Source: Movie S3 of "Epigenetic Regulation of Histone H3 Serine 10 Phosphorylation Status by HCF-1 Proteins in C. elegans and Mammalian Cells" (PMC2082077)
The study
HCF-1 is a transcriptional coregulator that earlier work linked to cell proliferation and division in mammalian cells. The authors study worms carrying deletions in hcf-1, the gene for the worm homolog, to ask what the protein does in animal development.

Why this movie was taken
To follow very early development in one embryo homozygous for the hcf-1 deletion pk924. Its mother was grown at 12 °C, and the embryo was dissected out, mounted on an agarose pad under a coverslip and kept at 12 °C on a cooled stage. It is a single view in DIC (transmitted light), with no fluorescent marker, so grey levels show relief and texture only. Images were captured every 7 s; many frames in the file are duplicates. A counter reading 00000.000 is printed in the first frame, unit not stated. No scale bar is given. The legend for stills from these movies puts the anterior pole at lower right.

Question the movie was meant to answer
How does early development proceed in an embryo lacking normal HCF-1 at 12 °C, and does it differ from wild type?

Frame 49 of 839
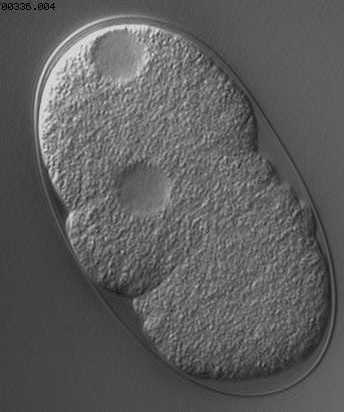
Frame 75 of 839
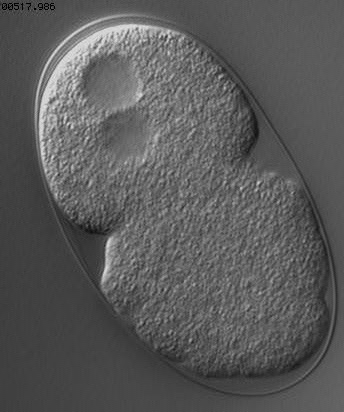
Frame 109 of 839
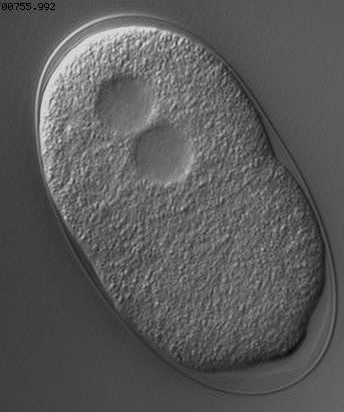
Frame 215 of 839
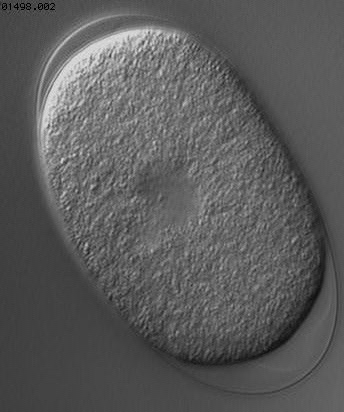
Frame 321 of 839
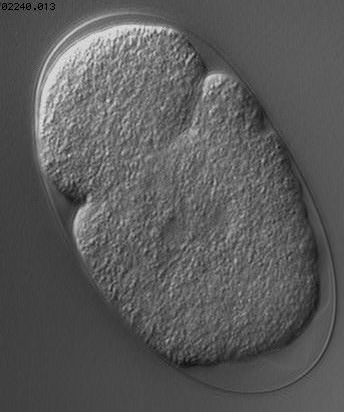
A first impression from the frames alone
First mitosis stalls as one compact clearing, then later mitoses run at ordinary speed. Frames: the pronuclear outlines are gone by about 1008 s, a single diffuse clearing persists, elongation is visible only from about 1736 s and furrows appear near 2000 s. The notes put the same interval at about 400 s in the study's 12 °C wild-type movie and in this embryo's own second mitosis. This internal control argues against cold or poor mounting as the cause of the delay. Known: the spindle checkpoint delays C. elegans mitosis when attachments fail, though its signal is weak in a cell as large as the zygote. Inference: something specific to the first mitosis, such as joining two pronuclear genomes, building the sperm-derived spindle or incomplete replication, failed and was partly resolved later.

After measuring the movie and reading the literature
Mutant worm embryo's first cell division drags on
In the one severely affected worm embryo lacking HCF-1 that was filmed, the first division took more than twice as long as the same cell's second, and no pair of spindle poles could be seen in the filmed plane for most of that time; the cause is untested.

The cause of this delay cannot be tested here: there is one severe embryo, one focal plane and no marker. Focus also changed as the pronuclear outlines vanished, so envelope breakdown may be later than it looks.

What is seen is a long first division. Outlines fade at 994-1050 s, the clearing stays compact, and the cell first changes shape at 1862-1890 s, about 850 s later; a lateral furrow notch comes at about 870-950 s. In the same cell's second mitosis the lateral notch follows by 295-365 s. The mild mutant takes 400-490 s. Wild type takes 345-400 s at its end card's 5 s per frame, or 480-560 s at the 7 s that Methods state and Fig. 5 requires. A focus-independent measure, pronuclear contact to furrow, is also long: about 1320-1370 s against about 915 s and at most 1085 s. The delay is therefore real in 1 of 2 filmed mutants, but its phase is not settled.

A detector of radial granule streaks finds two separated aster foci in 37/37 wild-type frames, 16/16 frames of this cell's second mitosis, 19/29 of the mild mutant's, and 1/52 of the long interval. A second focus beats a rotated-kernel null in 9/10, 6/8, 12/15 and 0/18 sampled frames. Three results limit this. At closer spacing 5/52 frames show two foci; blur makes the fixed threshold unreliable; and the lone focus beats its null in only 7/18 frames. I claim only that no clear, separated aster pair was visible in the filmed plane.

Weak elongation, misplaced regressing furrows and three clustered nuclei follow. The next spindle has two poles and the cell divides. Two normal centrosomes with failed division would usually leave four poles (established knowledge), so two hint at a shortage of pole organisers. Clustered poles or an upright spindle could mimic it.

The best account, inferred, is a defective first spindle with checkpoint-like prolongation. In pam-1 mutants the checkpoint lengthens the first mitosis by about 58 s, far less than here, which leaves room for late prophase delay.

The source's Fig. 5C shows this embryo, and its labels already contain the delay (17 to 32-34 min against 13 to 23 in wild type). Its text notes an unclear centrosome, a weak bipolar spindle and failed cytokinesis. Fig. 3 and S1 show only broods and hatching. What remains new is the within-cell comparison and the two-poled recovery, a modest case of a known kind. Tubulin, histone and centriole markers in many embryos, with crosses separating sperm from egg effects, would decide it.

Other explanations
1. Envelope breakdown happened later, below the focal plane, so the delay is before mitosis. For: refocusing at f149-151; the clearing shrinks, then regrows after about 1480 s. Against: radial streaks around the clearing from 1064 s, though asters exist in prophase too. About 22%.
2. Near-normal spindle along the viewing axis that later tipped into the plane. For: pronuclei stacked in depth; round clearing with the radial peak on it in 50/52 frames. Against: does not by itself explain the long contact-to-furrow time, and two normal centrosomes after failed division should give four poles. About 17%; it may combine with the best explanation.
3. Cold or mounting damage. Against: same cell's second mitosis is quick; S2 nearly normal. About 5%.
4. Multipolar first spindle. For: several furrows, three nuclei, a possible second dark spot at 1582-1694 s. Against: no stable extra focus; two poles next. About 6%.

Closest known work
PMC2082077 (opened; source): the same embryo, with the weak spindle and failed cytokinesis described and the times printed; the nearest result. Left as new: the measured length against the same cell's second mitosis, and the two-poled second mitosis.
PMC11022077 (opened, passages): nearest outside paper; pam-1 mutants lengthen first mitosis from about 244 to 302 s, mdf-2-dependent, n=37-40, with markers. Same kind; here another gene, a much larger delay, one embryo, no markers.
PMC7290841 (opened, passages): classes nematode embryos among those that delay mitosis without attachment.
PMC5289615 (opened, passages): zyg-1(it25) gives a bipolar first and monopolar second mitosis, the reverse order; PP1 loss over-duplicates centrioles from the second cycle.
PMC5278433 and PMC4777132 (opened, passages): centriole-duplication regulators (CK2, E2F-DP1); no match to a failed first division followed by a bipolar one.
O'Connell et al. 2001 on paternal zyg-1 (monopolar first, bipolar later) is recalled from memory, seen only in reference lists, not opened.

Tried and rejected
Cell solidity as a furrow timer was too noisy, so furrows were timed by eye. The first aster-map threshold was too high for this movie and was replaced by in-cell normalisation with a rotated-kernel null. Blur and noise controls: the wild-type and second-mitosis pairs stay detected at the fixed threshold, but that threshold is unreliable under blur because it also raises false second foci in the first mitosis; the null-based count is the one I keep. Gaussian blur only roughly imitates defocus and cannot test poles lying out of plane. Claims of three poles and of a proven single aster were dropped. Divisions after frame 655 were not timed because the counter is absent and there is a jump.

